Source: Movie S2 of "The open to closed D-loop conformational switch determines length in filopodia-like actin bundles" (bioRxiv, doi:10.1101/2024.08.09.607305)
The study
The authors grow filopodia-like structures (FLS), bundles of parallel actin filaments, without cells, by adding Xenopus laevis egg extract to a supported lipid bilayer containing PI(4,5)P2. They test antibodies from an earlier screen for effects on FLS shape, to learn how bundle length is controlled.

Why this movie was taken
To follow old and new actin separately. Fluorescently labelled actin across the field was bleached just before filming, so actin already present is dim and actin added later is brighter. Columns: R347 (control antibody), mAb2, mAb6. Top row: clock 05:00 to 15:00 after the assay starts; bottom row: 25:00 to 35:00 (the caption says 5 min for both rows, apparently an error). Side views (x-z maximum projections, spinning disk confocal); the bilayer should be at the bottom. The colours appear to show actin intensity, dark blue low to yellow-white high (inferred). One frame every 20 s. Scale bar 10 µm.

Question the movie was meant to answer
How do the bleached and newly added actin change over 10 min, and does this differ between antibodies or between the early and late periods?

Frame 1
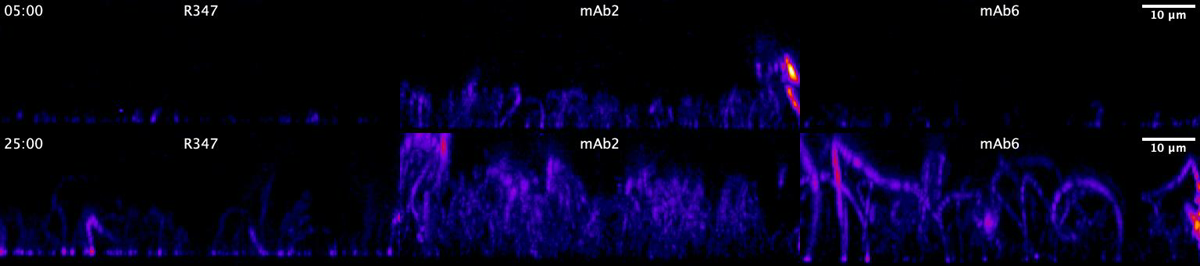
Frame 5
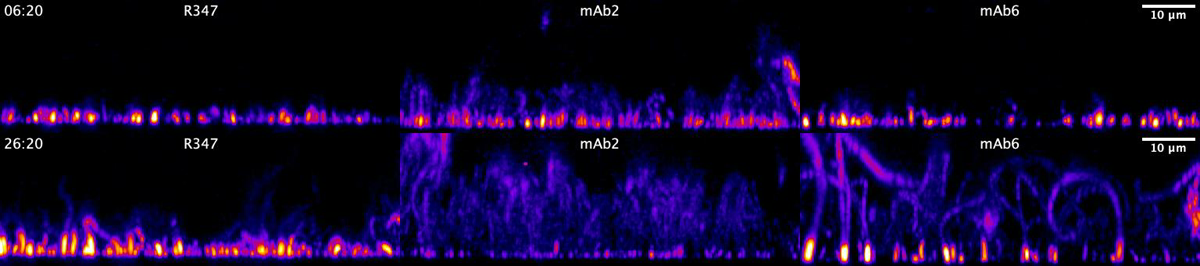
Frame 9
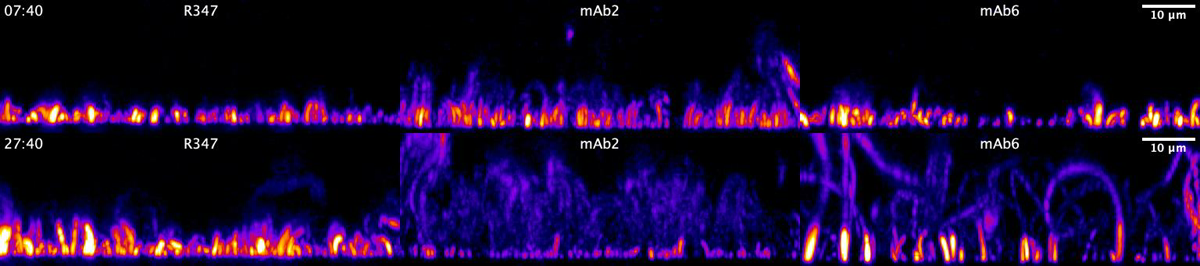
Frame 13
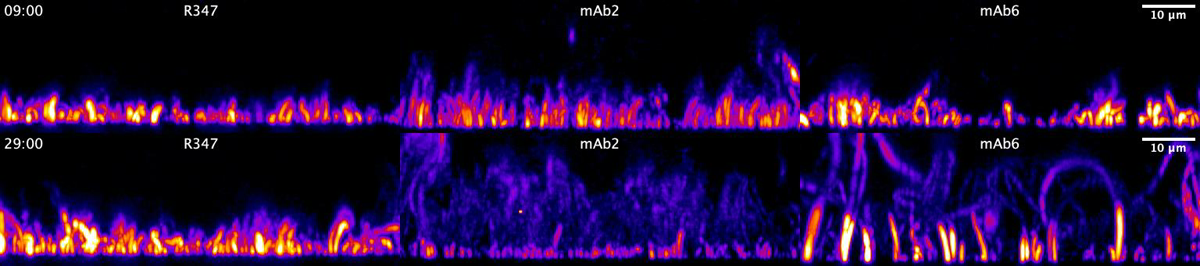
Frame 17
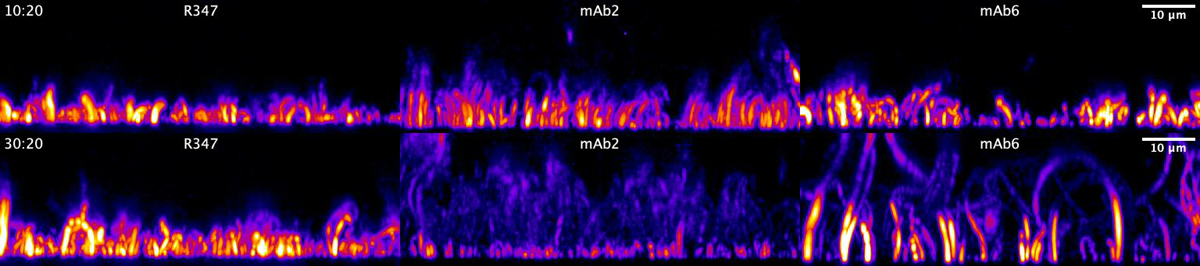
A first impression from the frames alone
MAb2 assembly switches from the strongest early to the weakest late. Seen: early mAb2 already stands several µm tall at 5 min and builds the deepest fresh layer by 15 min. Late mAb2 mostly regains a low basal band, while a few scattered bundles keep elongating. Inference: this could be site-by-site shutdown by capping or loss of elongation factors, local monomer exhaustion within the dense thicket, or poor diffusion of labelled actin to the bases. The few active bundles argue against uniform exhaustion of monomer.

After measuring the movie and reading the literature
Antibody-treated actin regrows slowly in a later field
In one pair of fields treated with the lengthening antibody mAb2, the layer of newly added actin was about half as tall in the later field as in the earlier one, which the authors' own movie caption already reports as slower incorporation.

In this cell-free system new actin is inserted where bundles meet the membrane, so after bleaching a bright basal layer should grow and lift the old, dim actin. The first reader wrote that mAb2 does this best early and worst late. Missing tests first: there is no replicate late mAb2 field, monomer was not measured, and early and late are different regions, so no bundle was seen to switch.

The late half is seen in the 1 mAb2 pair available. Fresh signal falls from 786 to 241. Since maximum projections undercount thin bundles, I also measured half-height: 4.6 to 2.2 µm, stable across three thresholds and all thirds of the field, and not produced by dimness alone. Columns above 4 µm fall from 32 of 50 to 3 of 50. The old thicket rises a median of only 0.4-0.6 µm, with a tracker that recovers added shifts of 1 and 2 µm, although some low patches rise more. The early half fails: mAb2 is not separable from mAb6.

The contrast with other antibodies is limited. Half-height is unchanged in the single late mAb6 and mAb14 fields, but their fresh layers are dimmer, and heights at a fixed threshold fall from about 6.5 to 3 µm. Thus all three lengthening antibodies weaken late in some measure, whereas neither R347 pair clearly does.

The cause is untested. A monomer shortage fits best: old actin is retained, the control recovers at the same time, and 49 of 50 mAb2 columns recover slowly. One mAb2 bundle at about 0.9 µm/min and the unchanged mAb6 and mAb14 half-heights speak against shortage alone. Added actin shortened mAb14 bundles, a result confounded by antibody titration. Site-by-site shutdown and blocked diffusion are not supported by column counts or by the weak positive density correlation. Field choice remains a serious rival, as this matted field is unlike mAb2 in Fig 1A.

The paper already reports the result. The Movie S2 caption says that incorporation at steady state is slower following mAb2; the text offers reduced monomer; Fig S8 shows these fields and notes variation by region. The nearest outside paper, PMC7148320, describes slow recovery through monomer depletion when cofilin is low. What remains is a within-field quantification and a weak suggestion of mechanical resistance. Replicate late mAb2 fields and 3D stacks would come first, then labelled monomer addition.

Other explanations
1. Field choice (about 0.25 as cause of the size of the mAb2 effect): different early and late regions of the assay; caption says rate varies by region; mAb2 in Fig 1A has long separate bundles unlike this matted field. For: N = 1. Against: all thirds of the ~77 µm field agree.
2. Foot-level change, by loss of elongation factors, capping or mechanical load (about 0.15): for, a full-speed outlier and little thicket rise. Against literal site-by-site shutdown: 49 of 50 mAb2 columns recover; non-recovering columns are commoner in mAb6 (5 of 50) and mAb14 (9 of 56). No tip protein was imaged.
3. Poor diffusion or local exhaustion under dense thicket (under 0.1): predicts less recovery below denser old actin; found rho +0.37, shift-test p 0.04, not corrected for the many tests, and projection density is imperfect.
4. Display or projection artefact (under 0.05 for the whole effect): maximum projection undercounts thin crowded bundles, so the 3-fold signal fall may be exaggerated; half-height survives dimming, and Fig S8B shows the same field far brighter before bleaching. Panel scaling is not stated in passages read.
5. Unequal bleaching or bleached monomer: not directly measurable; R347 recovers under the same protocol.

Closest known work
PMC11668490 (opened in part): published version of the source; same late slowing and same monomer explanation. Left over: only my within-field measurements.
PMC7148320 (passages read): formin-bead networks at low cofilin (100 nM) recover slowly by 10 min, attributed to monomer depletion. Same logic; purified proteins, no antibody.
PMC10152149 (passages read): actin comets in closed microwells use up monomer and stop unless disassembly and recycling refill it. Same logic; Arp2/3 comets, tiny volume.
PMC7980258 (passages read): tip complexes and growth velocities vary stochastically between FLS, which can account for a fast bundle beside slow ones; no antibody stall.

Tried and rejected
Strongest early: not separable from mAb6. Site-by-site shutdown as the main pattern: 49 of 50 columns recover. Diffusion block: correlation has the opposite sign. Dimness alone: early mAb2 dimmed to late brightness still measures 4.1 µm. My first draft's claim that mAb6 and mAb14 'elongate normally' late: narrowed, since fixed-threshold heights and brightness fall in both. My 'partly in source': withdrawn after reading the Movie S2 caption. Thicket tracking in mAb14 (median about 0 although fresh actin grew) and late R347 (2 patches) was uninformative.

